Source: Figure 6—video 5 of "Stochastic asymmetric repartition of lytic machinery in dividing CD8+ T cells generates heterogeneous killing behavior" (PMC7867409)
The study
The authors ask how human CD8+ T cells, which kill target cells using molecules stored in lytic granules, pass these granules on to their daughter cells when they divide. They use imaging flow cytometry, confocal microscopy, live imaging and mathematical modelling.

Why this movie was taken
It provides additional live examples of division in 3D over time. Human CD8+ T cells, stimulated for 72 h, were sorted in G2/M phase, loaded with dyes and placed in chambered slides with 100 µm micromesh wells at 37°C and 5% CO2. No genetic change is described. Blue is Hoechst (DNA); red is LysoTracker Red, which marks acidic late endosomal/lysosomal vesicles, of which lytic granules are an important fraction. The legend says spinning-disk microscopy, shown as an Imaris 3D reconstruction. Single panel with several cells in a gridded box. Scale bar 5 µm. The printed clock runs from 0:00:00 to 1:03:58 (read as h:mm:ss).

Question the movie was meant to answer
Where are the red vesicles before, during and after division, and how are they shared between the two daughter cells?

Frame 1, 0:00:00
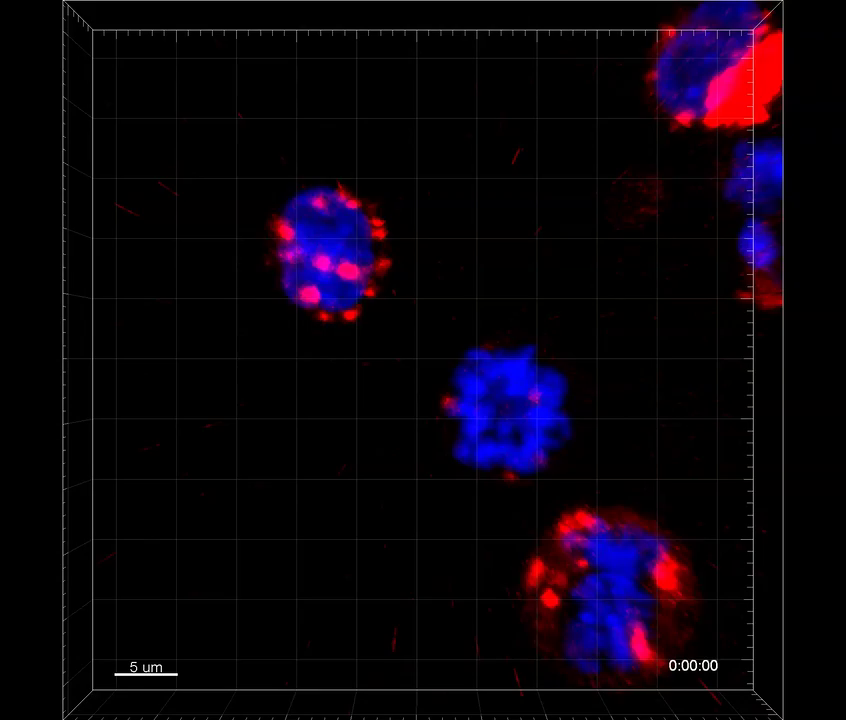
These are activated human CD8+ T cells, which kill targets by delivering perforin and granzymes from lytic granules, acidic organelles related to lysosomes. In interphase, such vesicles travel on microtubules and often gather near the centrosome. At mitosis the microtubules are rebuilt into a spindle, so the vesicles could be dispersed and inherited by chance, or actively directed so that each daughter gets a set share. The experiment tests this by following LysoTracker-positive vesicles, only some of which are lytic granules, alongside Hoechst-stained DNA in cells sorted in G2/M.

The cells start at different stages and with very different vesicle loads. The upper-left cell has a smooth, oval nucleus, suggesting G2 or very early prophase, and its discrete vesicles are already scattered around it; those overlapping the DNA probably lie above or below it in this projection. The central cell has condensed, lobed chromatin around a paler centre, consistent with a prometaphase or metaphase rosette seen end-on, and carries only a few faint vesicles. The lowest cell has clumpy chromatin, probably entering mitosis, with several vesicle clusters spread through its peripheral cytoplasm. By contrast, the top-right cell holds a massive acidic accumulation on one side of its nucleus, perhaps a pericentrosomal cluster, though a damaged cell is possible. No chromosome separation is clear in the three fully visible cells.

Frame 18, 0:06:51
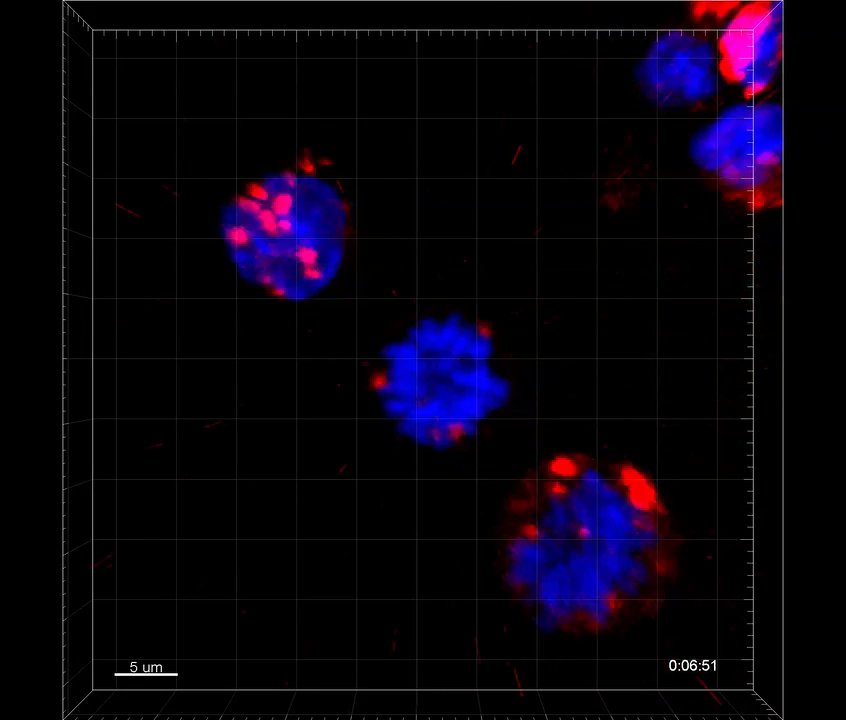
The mitotic cells are still before anaphase, and their acidic vesicles keep changing position without settling at a site that would predict how they will be shared. The central cell's chromosomes stay in a compact rosette for nearly seven minutes, supporting prometaphase or an end-on metaphase plate. Its sister chromatids are probably still held together while the spindle checkpoint awaits complete attachment. Its few faint vesicles remain around the chromosome mass.

In the lowest cell, a round body about 15 µm across, the chromatin spreads into a broad, pale-centred ring at 0:02:17 and then returns to an irregular mass, with no clear plate. No smooth nuclear boundary shows, so prometaphase is now more likely than prophase. Its LysoTracker clusters are rearranged between the first three time points, partly as if the whole pattern turned, and then keep roughly the same order round the periphery from 0:04:34 to 0:06:51. Cell rotation therefore probably explains part of the reshuffling, without excluding microtubule-based transport. The upper-left cell keeps its smooth nucleus, and its vesicles alternately bunch and spread.

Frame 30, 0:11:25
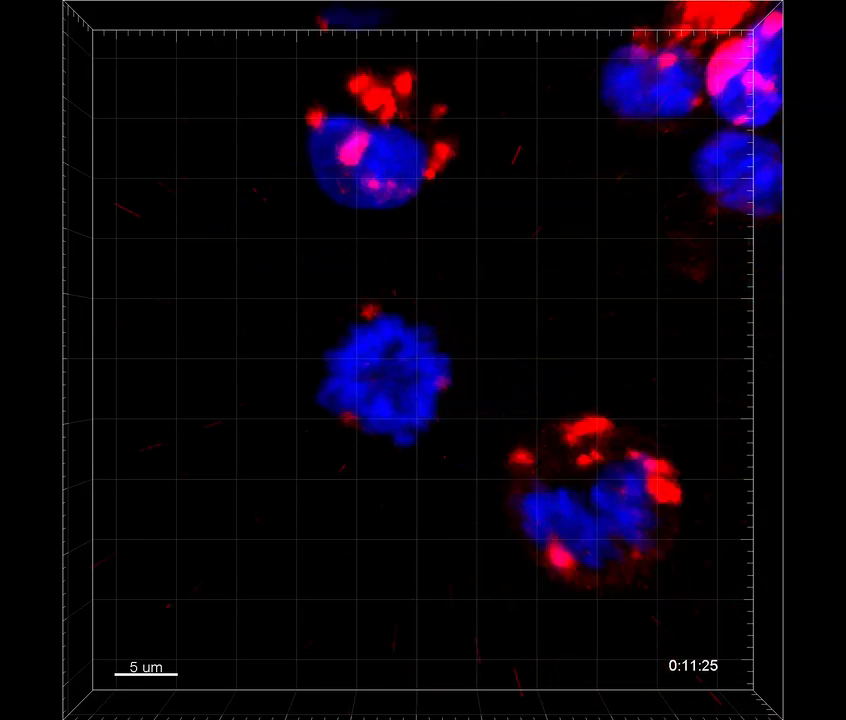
The lowest cell is reorganising its chromosomes, probably progressing through prometaphase. Its clumped chromatin has drawn into a smaller, notched, horseshoe-like mass, as expected when spindle microtubules capture chromosomes and gather them around the forming spindle. LysoTracker vesicles occupy the cytoplasm this frees, as well as several peripheral sites: bright clusters lie beside the notch, on one flank and on the opposite side. They are therefore clustered but not gathered at one pole, and with neither spindle nor division axis visible, their future shares cannot be predicted.

The upper-left cell behaves like an interphase cell, making early prophase less likely. Its nucleus stays smooth but becomes flattened on one side, where many vesicles now gather. This suggests clustering near a centrosome, although the cell has also moved several micrometres and may have turned, exposing vesicles previously projected over the nucleus.

The central cell keeps its rosette, with no anaphase after more than 11 minutes; its sparse vesicles still shift around the chromosomes.

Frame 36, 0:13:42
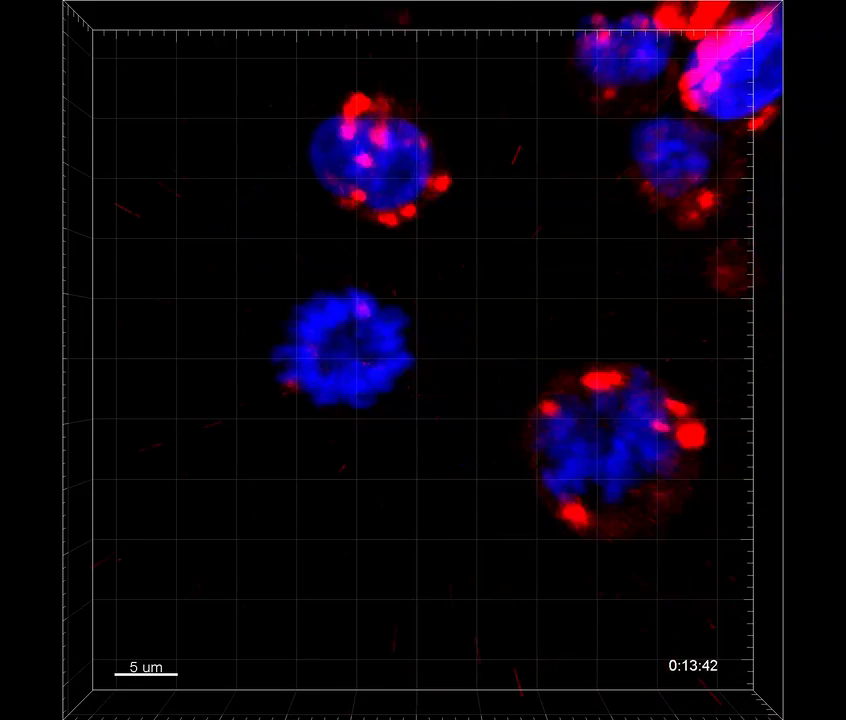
The lowest cell is rearranging its chromosomes while its vesicles largely hold their places. Its horseshoe of chromatin has opened into a broader, radially lobed mass that fills most of the former notch around a small, darker centre. This fits a prometaphase ring, with chromosomes arranged around the forming spindle. The whole cell has drifted about 4 µm, but its main LysoTracker clusters keep nearly the same relative positions around the periphery. Rolling alone therefore explains the chromatin change poorly, and the vesicles may be loosely confined outside the spindle region. They still occupy several sides, with no single pole favoured.

The central cell's rosette now has a clearer hollow centre and scalloped rim, strengthening the reading of a chromosome ring viewed down the spindle axis, with arms pointing outward; anaphase has not begun.

The upper-left cell's nucleus stays flattened and slightly indented, about 10.5 by 7.5 µm, but its vesicles now lie on both broad faces and over the nucleus. The earlier one-sided gathering was therefore transient or a matter of orientation, not stable clustering at a centrosome.

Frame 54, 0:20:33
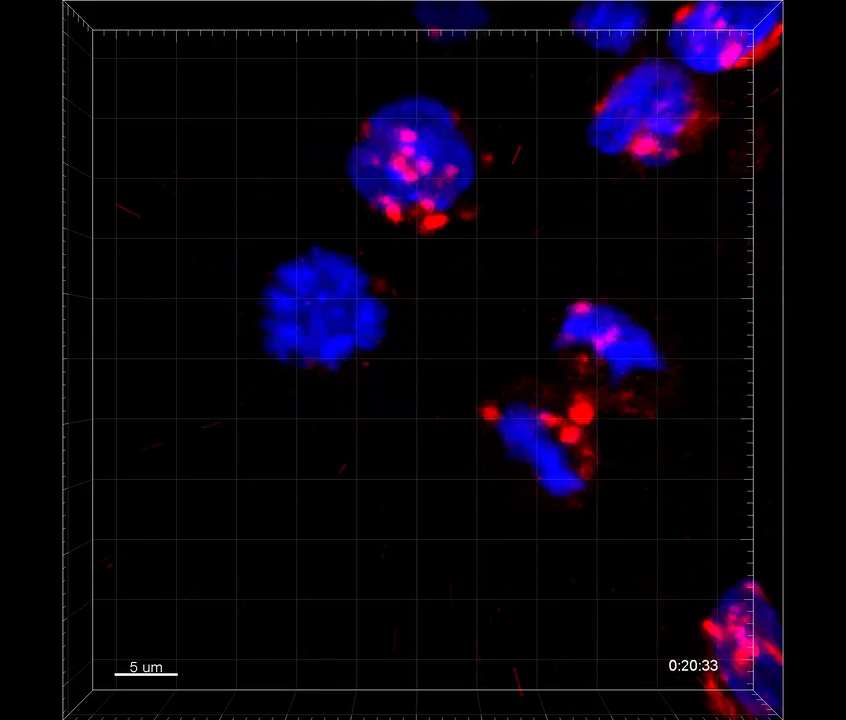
The lowest cell has gone through anaphase and is being cut in two. Its chromosomes were still one mass at 0:15:59, two partly separated masses about 7.5 µm apart at 0:18:16, and now form two compact bars about 11 µm apart, consistent with late anaphase or early telophase. This implies that the checkpoint was satisfied, cohesin was cleaved and the spindle pulled and pushed the sister sets apart. Faint diffuse LysoTracker signal outlines the cell: a body about 14 µm across before anaphase narrows to roughly 8 µm between the sets at 0:18:16 and 5 µm now, so a cleavage furrow is closing.

The vesicles, which still ringed the periphery at 0:18:16, now lie largely between the two sets. The brightest sit in the narrowing waist and beside the lower set, while fewer, smaller ones accompany the upper. The furrow may have carried vesicles near the equatorial cortex inward as it closed; simple exposure by the retreating chromosomes or transport along midzone microtubules is also possible. The early distribution looks unequal, but vesicles in the waist could still go to either daughter.

The central cell's ring has filled into a disc, probably through tilting or chromosome rearrangement; no separation is visible, although end-on anaphase would be hard to see. The upper-left cell remains in interphase, its vesicles still reshuffling.

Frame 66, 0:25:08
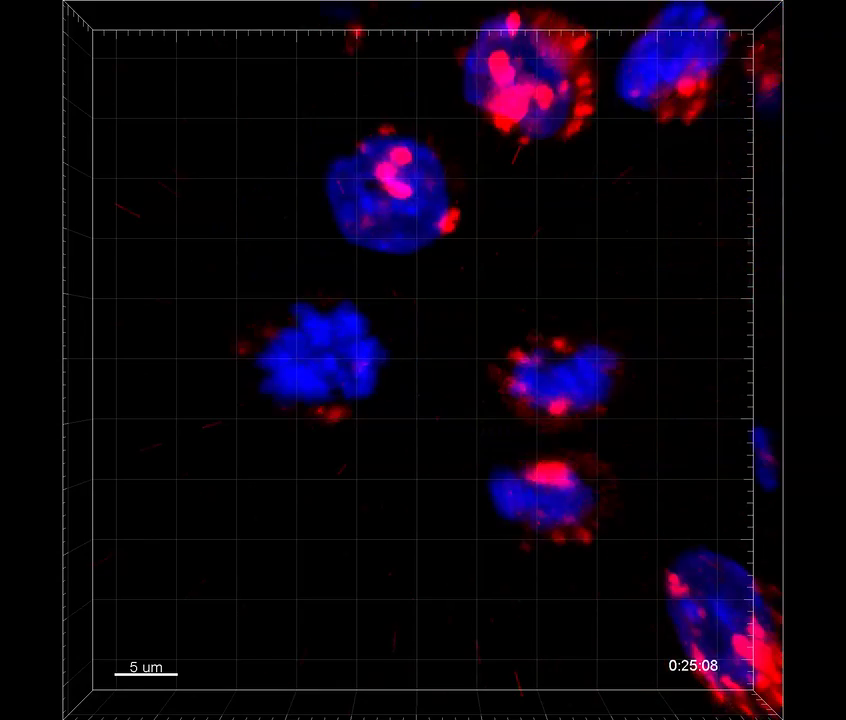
The divided cell has split its contents between two bodies: by 0:22:51 its diffuse LysoTracker signal forms two separate rounded outlines with a dark gap between them, so the furrow has closed to below what the dye can show within about 5–7 minutes of first chromosome separation. A thin bridge may remain, and abscission cannot be judged. Vesicles have left the midzone and grouped around one chromosome set or the other. The sets have become broader and less uniformly bright, consistent with telophase decondensation and nuclear reassembly.

Both daughters inherit vesicles, but in different arrangements. The lower has one large cluster facing its sister plus a few on the far side; the upper has several smaller ones around its chromatin. The total LysoTracker signal is close to even, about 47:53 at 0:22:51 and 45:55 at 0:25:08, so the imbalance seen while vesicles lay in the waist largely disappeared as the halves closed. These are display brightnesses in projection, not vesicle counts. The sister-facing cluster could reflect former midzone vesicles trapped by furrow ingression, or transport towards a relocating centrosome.

The central cell's chromosomes have become more lobed but remain one mass, so anaphase is still not evident after 25 minutes. The upper-left cell remains in interphase, its vesicles now in fewer, larger clusters.

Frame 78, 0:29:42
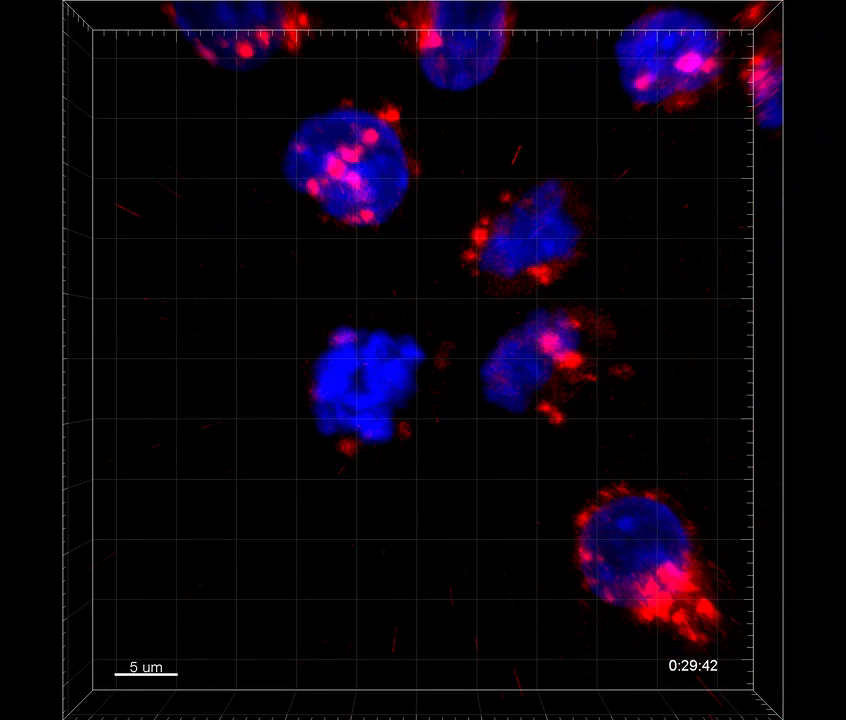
The two daughters are rebuilding interphase nuclei and redistributing the vesicles they inherited. Their chromatin is broader, dimmer and less bar-like, as expected when chromosomes decondense in telophase. The lower daughter's sister-facing LysoTracker cluster persists at 0:27:25, but by 0:29:42 it has given way to several smaller groups along one flank, so the midzone-facing position was temporary. Re-forming microtubules could be dispersing it, though rotation may contribute. The sisters have moved about 10 µm together, staying roughly 9–11 µm apart while neighbours moved differently; a midbody bridge may still link them, but none is visible.

The central cell again shows a hollow chromosome ring, supporting tilt or rearrangement for its earlier disc. It is still not in evident anaphase after nearly 30 minutes, perhaps because of an unsatisfied checkpoint.

An interphase cell moving in at the lower right carries its vesicles in a mass behind its nucleus relative to its travel. This resembles a migrating T cell, whose centrosome and lysosomes commonly lie toward the rear uropod, and contrasts with the scattered vesicles of the dividing cells.

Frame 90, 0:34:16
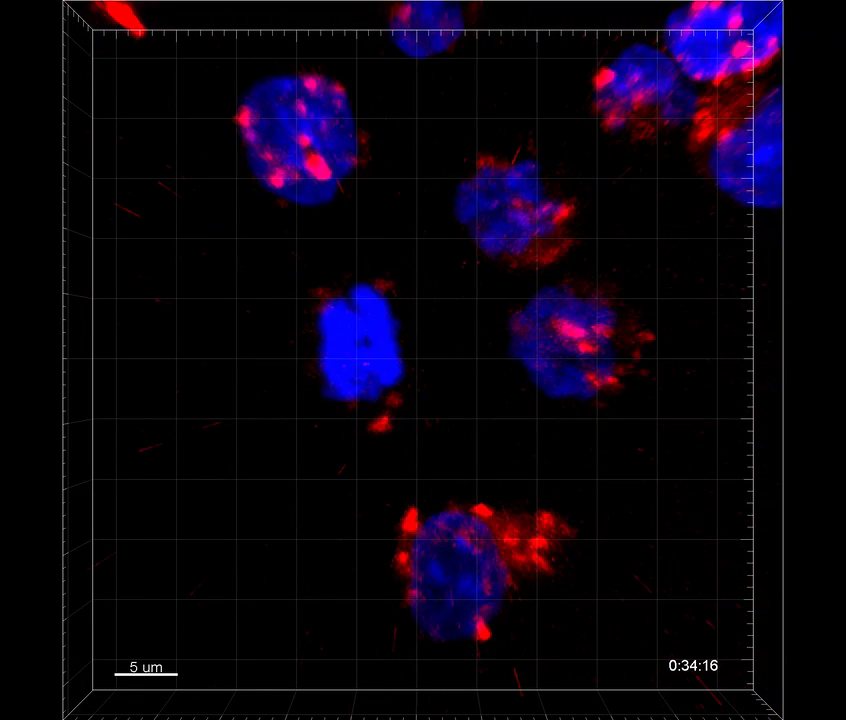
The daughters are continuing to rebuild interphase nuclei. Their chromatin stays dim and becomes rounder and broader, most clearly in the lower daughter, as expected when chromosomes decondense and nuclei import protein and swell. Both retain LysoTracker vesicles, but the upper daughter's flank clusters spread over the chromatin by 0:31:59 and then lie mainly along one side. The lower daughter's remain biased to one flank, partly over the nucleus. Newly organised microtubules could be drawing them towards a centrosome, though rotation could also explain this. The nuclei are now about 12 µm apart; abscission cannot be judged.

The central cell's chromosome mass narrows and becomes more rectangular but keeps its small central hole, consistent with a ring tilting or tightening, still without evident anaphase.

The interphase cell below travels about 14 µm, and its main vesicle mass swings round to stay behind the nucleus. This strengthens the uropod interpretation, although some vesicles also lie ahead.

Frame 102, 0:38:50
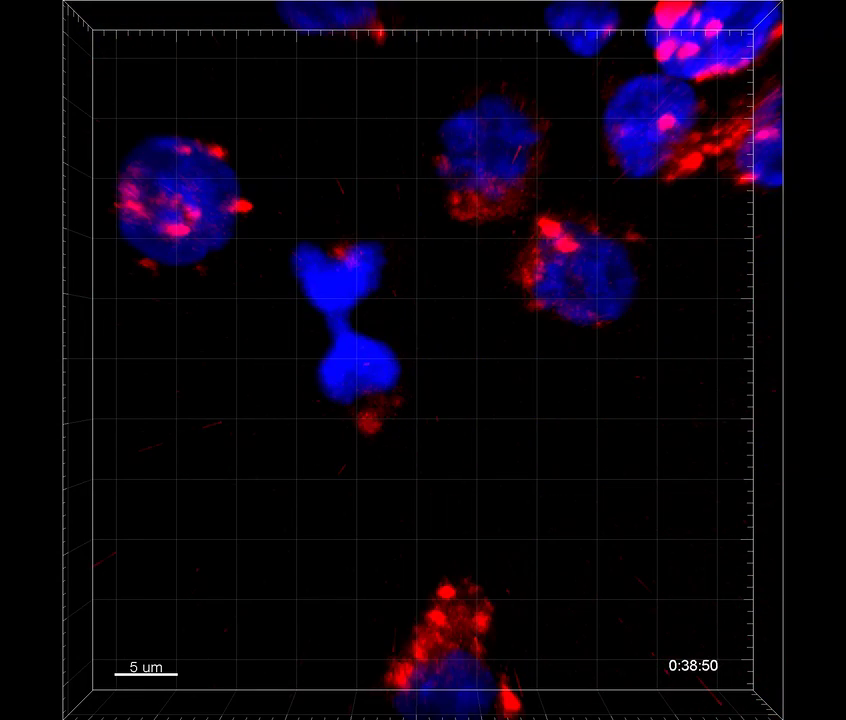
The central cell has at last entered anaphase, after more than 34 minutes as a single chromosome mass. By 0:36:33 its chromatin is elongated and indented, and by 0:38:50 it forms two masses about 7 µm apart. The ring seen end-on earlier had probably tilted, bringing the division axis closer to the image plane. A strand of DNA still joins the sets, suggesting a chromatin bridge from lagging or incompletely resolved chromosomes, although blur could merge them.

Its sparse LysoTracker vesicles lie on the outer, pole-facing sides: some in the notch of the upper set, a cluster beyond the lower one. Both future daughters should therefore receive some. This differs from the first division, where vesicles lay mostly in the midzone, arguing against one fixed route.

The earlier daughters, now about 13 µm apart, carry vesicles mainly on their sister-facing sides, perhaps near centrosomes drawn towards a former bridge, though rotation is possible. The migrating cell leaves the field with its vesicles trailing, supporting the uropod reading.

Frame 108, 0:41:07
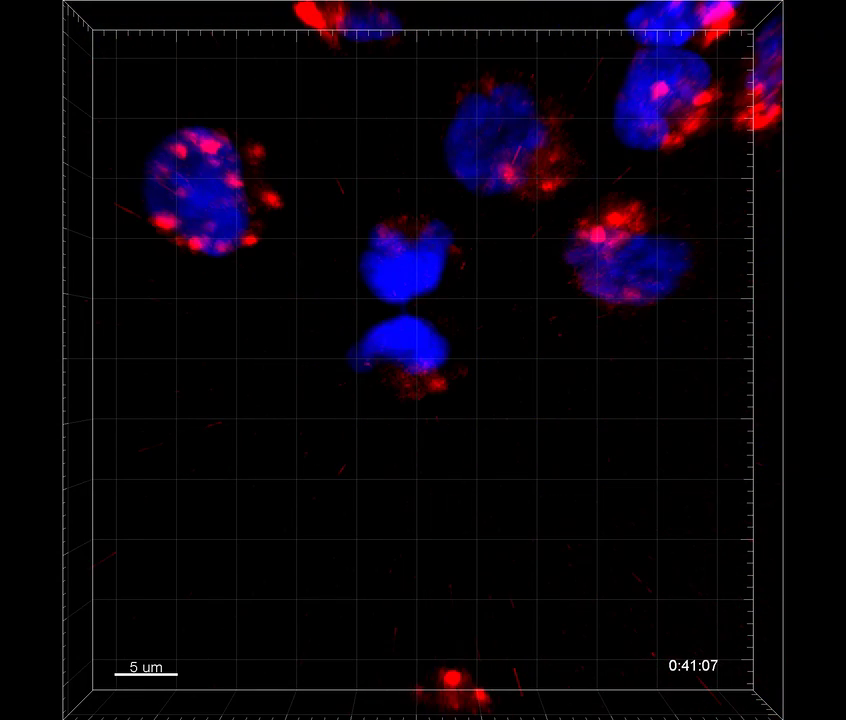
The central cell is finishing chromosome segregation. Its two DNA sets are now separated by a clear gap crossed by only a very faint thread, so the earlier strand has largely resolved or retracted. Topoisomerase II may have untangled the last linked DNA, although the broader strand could partly have been blur. The sets have moved no farther apart, at about 6–7 µm in projection, so stretching alone does not readily explain the thinning.

Both sets are now cupped toward their poles, as late-anaphase or early-telophase chromatin often is around a spindle pole. Faint LysoTracker vesicles fill each hollow, suggesting that they cluster near the centrosomes. Each future daughter therefore holds some, but cytokinesis cannot be seen.

The earlier daughters have moved to about 15 µm apart, suggesting that any bridge is long or already cut. Their vesicles still lie broadly on the sides facing each other, making a lasting polarity more plausible than chance rotation, though not proven.

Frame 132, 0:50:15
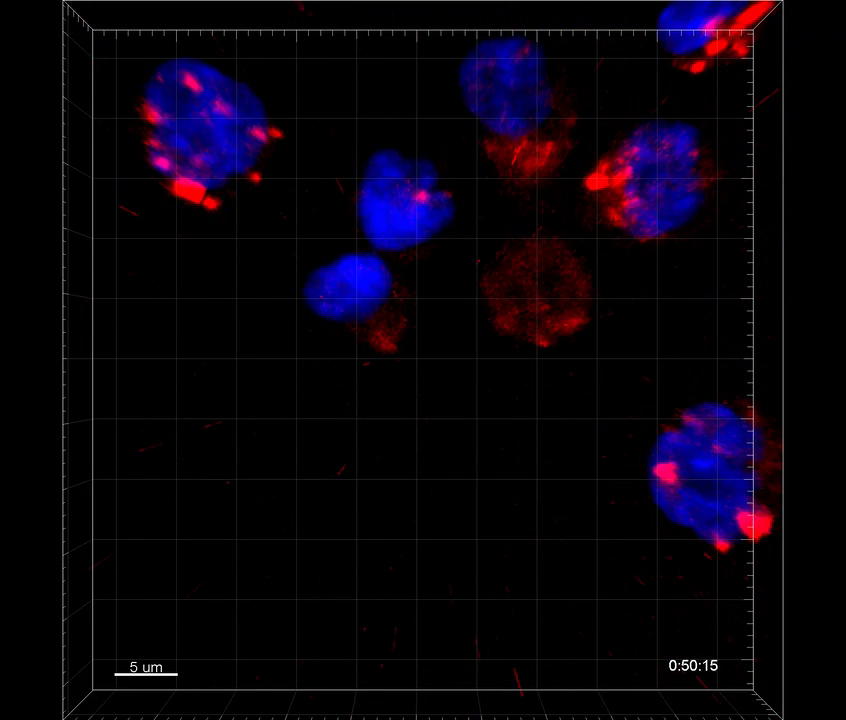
The central cell's daughters are moving through telophase, and both have inherited vesicles in nearly equal amounts. From 0:41:07 to 0:47:58 LysoTracker vesicles stay in or beside the hollow of each chromatin mass while the pair rotates. That persistence supports retention near the spindle poles. Each daughter's share of the signal stays within about 40–60% to 0:50:15, although the upper then concentrates much of its share in one brighter spot while the lower keeps a diffuse flank cluster. The masses stay bright and compact, so decondensation is limited. Their centres remain only 6–8 µm apart, with the nearest edges almost touching, so a thin chromatin link could persist unseen. Cytokinesis cannot be judged, because this cell's diffuse LysoTracker signal is too faint to outline it.

The earlier daughters remain about 13–16 µm apart, with most vesicles still broadly on their facing sides, favouring persistent polarity. One now carries about two-thirds of the pair's signal in a bright, dense cluster and its sister a dimmer, more diffuse group. Their totals were nearly even just after the furrow closed, so vesicle maturation, changing acidity or depth probably adds to any inherited difference.

A round body, about 9 µm wide, appears between 0:45:41 and 0:47:58 with diffuse LysoTracker but no evident Hoechst. Its abrupt arrival suggests a poorly stained or damaged cell entering the volume, not a division product.

